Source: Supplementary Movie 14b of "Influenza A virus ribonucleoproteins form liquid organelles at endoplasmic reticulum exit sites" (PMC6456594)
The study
The authors study cytoplasmic inclusions that hold viral ribonucleoproteins (the viral RNA segments with nucleoprotein and polymerase) in infected human A549 lung cells, and ask what physical properties these inclusions have.

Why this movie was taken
It is part of a set in which infected live cells receive regular medium, water or 1,6-hexanediol. The cell is infected with a PR8 virus encoding the polymerase subunit PA fused to GFP, so the grey signal reports PA-GFP. From the file order and the text, this is the part filmed after water was added (hypotonic shock, 80% water); its own description is cut off, so the treatment is inferred. Single panel, confocal time-lapse. The printed clock runs from 00:00 to 10:00 (min:s), over 301 frames, so about 2 s apart. Whether 00:00 is the exact moment of addition is not stated. Infection was at 10-16 h. Scale bar 10 µm.

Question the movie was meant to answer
Does the distribution of PA-GFP in the cell change over time after the water is added, and if so how, where and when?

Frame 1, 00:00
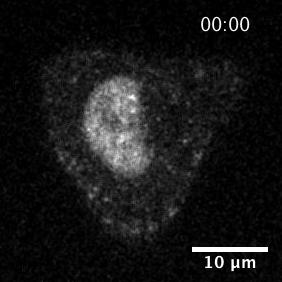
This A549 lung cell is making influenza polymerase, and PA-GFP follows its PA subunit whether free, in polymerase complexes or bound in viral ribonucleoproteins (vRNPs). From other work, PA enters the nucleus, where the polymerase transcribes and replicates the eight RNA segments. New vRNPs are then exported and carried on Rab11-positive membranes, and they collect in cytoplasmic inclusions near ER exit sites, where segments probably meet before packaging at the plasma membrane [PMC10695400].

Water should enter by osmosis, swelling the cell and diluting its proteins and salts. Inclusions held together by weak, concentration-dependent contacts, as in a liquid condensate, should then shrink or dissolve, while a solid aggregate should resist. Dissolved material would spread through the cytosol rather than vanish.

At 00:00 the nucleus holds the strongest PA-GFP signal, with bright foci and PA-poor patches that may be nucleoli. The cytoplasm carries a haze and many small puncta, most noticeable along the cell edge, which are probably vRNP inclusions already in decline. The paper's companion movie, filmed before the addition, shows what looks like this same cell crowded with larger, brighter inclusions, including one about 2 µm across near the narrow tip that is missing here. Dissolution has therefore probably begun, although the gap between the two movies is unknown and imaging settings or focus may have changed.

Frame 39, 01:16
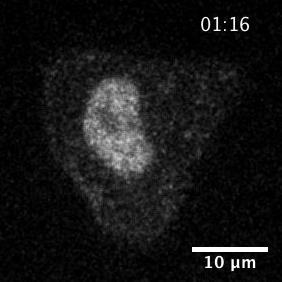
The cytoplasmic PA-GFP clusters are losing their contents. The loss runs through the whole interval: puncta deep in the cytoplasm go first, those lining the margin near the narrow tip last to about 00:50, and by 01:16 mostly haze remains, its fine-scale unevenness down by more than a third since 00:00. The authors' square at 00:14, near the tip where the largest inclusion sat before treatment, holds only small puncta. This fits inclusions held by weak contacts that loosen as entering water dilutes vRNPs and their partners. The haze keeps its level without brightening, as expected if a modest amount of freed material spreads through a swelling cell.

The nucleus keeps its PA-GFP, dimming by about 6%. The bright foci on its side facing the bulk of the cytoplasm fade gradually but can still be found near 01:16. The outlines of cell and nucleus do not widen, so any swelling must be mainly upward. Bleaching would dim haze and puncta together, and nuclear foci and PA-poor patches stay recognisable, so focal drift is a weak explanation. A cell filmed in regular medium keeps its punctate contrast over the same time. Dissolution is therefore likely, though one plane cannot prove it.

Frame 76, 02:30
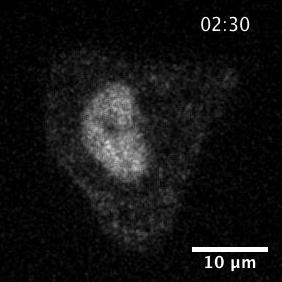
The cytoplasmic vRNP inclusions have not re-formed: PA-GFP stays as a haze reaching the cell margin, weak spots do not persist, and the haze becomes slightly smoother still, so the last traces of clustering are probably dispersing. If dilution dissolved the inclusions, vRNPs and their partners remain too dilute to condense again. In other cells, ion efflux begins to reverse swelling within minutes, but the cell profile has narrowed by only about 4% since 00:00, too little to show volume recovery.

The nucleus responds as well. Its PA-GFP evens out, with foci near its end facing the broad cell edge fading and the PA-poor patches losing contrast by 02:00 to 02:30, while its mean level dims modestly. The cytoplasm does not brighten in return, which argues against a large nuclear release. Smoother nuclear PA-GFP could mean polymerase diluted and spreading between loosened chromatin, since hypotonic stress transiently decompacts chromatin in other cells [PMC8535785]. A small focus shift could add to it, but the nuclear border keeps nearly the same sharpness and the main foci stay in place, so focus alone does not easily explain the loss of cytoplasmic puncta.

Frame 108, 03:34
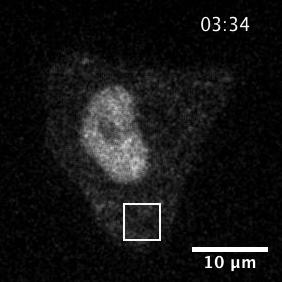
The vRNP inclusions are at their most dispersed, and from about 03:22 a first faint return of clustering appears. Until then PA-GFP is a nearly even haze; afterwards small puncta begin to show along the margin near the narrow tip, although they remain close to the noise. The authors' square, printed at 03:34 over the area it marked at 00:14, surrounds cytoplasm holding only haze, so it does not mark a visible inclusion.

The cell has also begun to narrow. Its profile is about a tenth smaller than at 00:00, mainly because the broad edge draws in, and the nucleus contracts with it. Ion and water efflux after swelling could do this and would concentrate vRNPs and their partners, but retraction or a changing section would look similar, and a cell filmed in regular medium also narrows slowly.

The nucleus keeps its PA-GFP with no further dimming. Two foci in its half facing the narrow tip hold their places throughout, and the main PA-poor patch, probably a nucleolus, becomes clear again. Polymerase is therefore still held in a stable nuclear pattern, and focal drift remains a weak explanation for the lost puncta.

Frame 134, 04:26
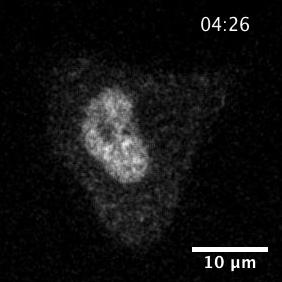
The cell is narrowing and its PA-GFP is becoming more concentrated, while its inclusions re-form only briefly. Small puncta stand along the margin near the narrow tip between about 03:36 and 04:18, and a spot near the tip itself recurs from 04:00 to 04:18, but by 04:26 these sink back into haze. They may be short-lived vRNP clusters or vRNP-carrying vesicles passing through the section. Nothing grows in the area the square marked.

The cell profile loses about another 6% of its starting area as the broad edge draws in, and the nucleus becomes smaller and about 7% brighter without gaining total PA-GFP. Contents packed into less volume would look like this, so water is probably leaving the cell, although a retracting or shifting cell cannot be excluded from one plane.

Inside the nucleus PA-GFP becomes coarser over many frames. Clumps strengthen in the half facing the narrow tip and beside the probable nucleolus, and a second, smaller PA-poor gap stands out again where one was visible at 00:00. Polymerase may be following chromatin that compacts again as water leaves, so this is better read as a response than as noise.

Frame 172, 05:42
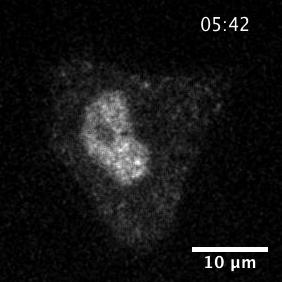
Small PA-GFP clusters are re-forming in the cytoplasm. One appears near the broad margin beside the adjacent nuclear end at about 04:48 and stays within about a micrometre of that site through 05:42, and from about 05:20 others collect along the margin near the far corner. The cytoplasm as a whole grows slightly more uneven after its low at 04:20 to 04:50. Lasting for close to a minute makes chance noise unlikely for the first cluster, though vRNP-carrying vesicles held near the margin would look the same.

The narrowing of the cell slows, leaving its profile about 18% below its starting area. If that reflects ion and water loss, vRNPs and their partners could have been concentrated enough to condense again. Spontaneous reassembly in continuing hypotonic medium has been reported for another A549 condensate, the antiviral protein MxA, after about 7 to 15 minutes [PMC9655878], so partial recovery without a medium change is plausible.

The nucleus keeps its PA-GFP, with no large release that could supply these clusters. Its coarser pattern persists: the same foci, the probable nucleolus and the second PA-poor gap stay in place, so the change seen at 04:26 was not a momentary focus effect.

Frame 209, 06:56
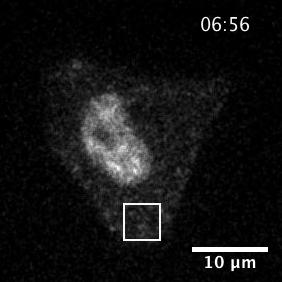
The cell keeps rebuilding small PA-GFP clusters, but each lasts only a minute or so. The cluster beside the nuclear end nearest the broad edge holds its site until about 06:20 and then fades to a weak spot. Clusters along the margin near the far corner, some drawn out into short streaks, last to about 06:30. From about 06:24 a new one brightens in the broad corner next to the nucleus, as a short streak at 06:32 and a soft patch at 06:56, and weak spots come and go near the narrow tip from 06:20. As one site fades another brightens, so the unevenness of the cytoplasm rises slightly overall. This fits weakly held vRNP clusters forming and loosening near their threshold, or vRNP-carrying vesicles pausing in the section.

The authors' square, printed again at 06:56 near the narrow tip, contains only slightly grainy haze, so the place that held the largest inclusion before treatment has not rebuilt one.

The cell outline is now steady after its earlier narrowing, so any water loss has paused. The nucleus retains its PA-GFP, its foci and both PA-poor patches in a stable arrangement, so the two pools remain separate.

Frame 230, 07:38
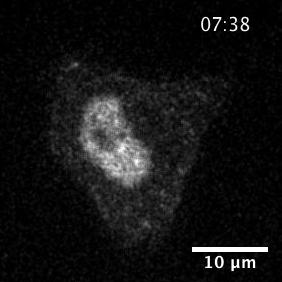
The cytoplasm is still mostly a dispersed pool of PA-GFP, but one local cluster is now well supported. In the broad corner next to the nucleus, a spot is present at 07:04 and 07:10, strongest near 07:12 to 07:16, weaker at 07:24 and 07:32, and back as a short streak at 07:38. Repeated brightening in nearly one place since 06:24 makes chance noise unlikely. It could be a small vRNP cluster, vRNP-carrying membrane held near the margin, or a fold of the cell edge that concentrates the haze. The cluster beside the nuclear end nearest the broad edge also returns, from about 07:00 to 07:20, so such sites appear to be reused rather than chosen at random.

In the area the square marked at 06:56, a weak spot stands out near the narrow tip from about 07:20 and again at 07:38, too faint to count as an inclusion yet.

The cell starts to narrow again, to about a fifth below its starting profile, and the nucleus brightens slightly while its foci sharpen. Renewed water loss would concentrate both compartments, though retraction is possible. The nucleus keeps its PA-GFP without visible release.

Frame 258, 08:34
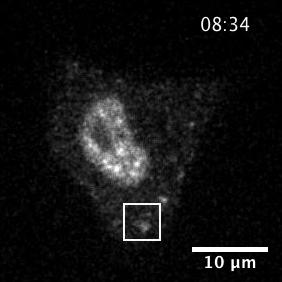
The cell is probably re-forming small vRNP clusters, because PA-GFP now concentrates at several cytoplasmic sites and one of them lasts. A cluster at the margin beside the nuclear end facing the narrow tip brightens from about 07:40 and stays at nearly the same site through 08:34. Others form in the cytoplasm between nucleus and far margin from 07:50 to 08:20, and in the broad corner next to the nucleus until about 08:24. Near the narrow tip, weak spots lengthen into a streak by 08:20 and then gather into one compact cluster by 08:30, inside the authors' square at 08:34; rounding up is how a liquid-like cluster would behave, though focus could contribute. Fine-scale unevenness of the cytoplasm reaches its highest level since about 00:40, but the clusters stay far smaller than the inclusions seen before treatment.

The cell profile shrinks to about a quarter below its start, and the nucleus is smaller, with its foci brighter. If ions and water are leaving, vRNPs and their partners could be concentrating enough to condense again. Narrowing alone is not proof, because a cell filmed in regular medium also narrows. Gathering of vRNP-carrying membranes remains possible, and the nucleus shows no release to supply these clusters.

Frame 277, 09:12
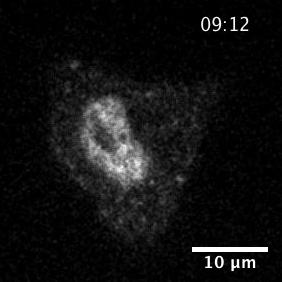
The cell holds some PA-GFP clusters only briefly, while one endures. The cluster near the narrow tip is compact at 08:40, holds through 08:46, weakens by 08:54 and is lost in haze by 09:00, after about half a minute as a bright compact body. Its neighbour toward the margin is weak at 08:40, bright at 08:46 and then fades. The cluster at the margin beside the nuclear end facing the tip stays visible throughout, as it has since about 07:40, and brightens slightly by 09:12. The spot in the broad corner fades near 08:40 and is back from about 08:48.

If these are vRNP clusters, their contacts are probably too weak in diluted cytosol to hold most of them together for long, and those attached at the margin may be stabilised by membrane or cytoskeleton. Equally, vRNP-carrying vesicles could be leaving the optical section. A simple focus change fits less well, because the margin cluster and the nuclear foci stay sharp while the tip loses its cluster.

The outline stops narrowing, so no further water loss is apparent, and the nucleus keeps its PA-GFP in the same clumped pattern.

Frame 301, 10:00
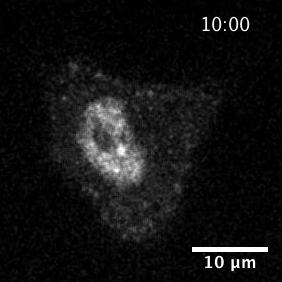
The cell ends the movie with PA-GFP mostly dispersed but with a few small clusters held near its margin. The most durable, beside the nuclear end facing the narrow tip, brightens to its strongest near 09:42 after lasting about two minutes, looks double at 09:36 and stretched at 09:44, then weakens and shifts slightly along the margin toward the tip by 10:00. It may be vRNP-carrying vesicles meeting and separating, or a small inclusion growing and then loosening; movement partly out of the section is also possible. The spot in the broad corner persists and brightens near 09:50. The cytoplasm is more uneven than at 02:30, yet nothing resembles the large inclusions present before treatment, so recovery is real but small. The outline stays at its narrowed size, so volume change has stalled.

The nucleus retains its PA-GFP. Its foci, including the one beside the probable nucleolus that has been in place since about 04:00, keep their arrangement, so polymerase is held at stable sites, perhaps on compact chromatin. Overall, early loss with partial, small-scale re-formation favours weakly held inclusions, although one optical section cannot prove that they dissolved.

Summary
Influenza polymerase, followed by PA-GFP, works in the nucleus. From other work, new vRNPs are exported and gather on Rab11-positive membranes in cytoplasmic inclusions. If weak contacts hold those inclusions together, osmotic dilution should dissolve them.

Before treatment, a companion movie of what appears to be this same cell shows many bright inclusions, one about 2 µm across near the narrow tip. At 00:00 only small puncta remain. They fade through the first minute, and PA-GFP is most evenly spread from about 02:20 to 03:20. Small clusters then return: briefly near the tip margin at 03:36 to 04:18, near the broad margin from 04:48, and at several sites by 08:34. Most last about a minute or less, but one beside the nuclear end facing the tip lasts more than two minutes. None approaches the size of the original inclusions.

The nucleus keeps its own pool. Its PA-GFP evens out and dims until about 03:00, then becomes coarser and brighter from 03:30 to 05:00, and again by 08:30. Over the same periods the cell profile shrinks, to about a quarter below its starting area, mainly by retraction of the broad edge. Swelling is never visible in this plane.

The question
Yes, PA-GFP changes its distribution. In the cytoplasm it goes from puncta, mainly along the margin at 00:00, to haze by 01:16. It is smoothest at 02:20 to 03:20, when fine-scale unevenness is little more than half its 00:00 value, and then partly recovers to about four-fifths of that value by the end. The haze itself stays at nearly the same level. In the nucleus PA-GFP is retained, becoming smoother and then coarser around stable foci.

This favours inclusions whose contacts weaken on dilution. A cell in regular medium keeps its punctate contrast for ten minutes, so bleaching alone is unlikely, and stable nuclear detail makes focal drift a weak explanation. The treatment is inferred, the moment of addition is unknown, imaging settings may differ from the earlier movie and the section is single, so dissolution is likely rather than proven.

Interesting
1. The cell and nucleus contract in two phases, about 02:30 to 05:00 and 07:20 to 08:30, and the nucleus brightens as it shrinks. This is what ion and water efflux would produce. The regular-medium cell also narrows by about a fifth, but its nucleus dims without such a rebound. I am confident of the smaller profile, and only moderately of water loss as its cause. Three-dimensional volume imaging, with and without an inhibitor of volume-regulated anion channels, would test it.

2. Nuclear PA-GFP smooths and then coarsens around foci that keep their places from about 04:00 to 10:00, some of them visible much earlier. Polymerase may be following chromatin that loosens and compacts with water content; hypotonic stress transiently decompacts chromatin in other cells [PMC8535785]. The regular-medium nucleus also coarsens somewhat, so the cause is uncertain. DNA, nucleolar and viral RNA labels would help.

3. Small clusters return without a medium change, at reused sites near the margin. In A549 cells, MxA condensates dissolve within 1 to 3 minutes in moderately hypotonic medium and often reassemble 7 to 15 minutes later [PMC9655878]. vRNP inclusions may behave similarly, or Rab11 vesicles may be pausing there. My confidence is moderate for the return, low for its cause. Rapid volumetric imaging of PA-GFP with Rab11 and nucleoprotein, then restoring isotonic medium, would distinguish these.

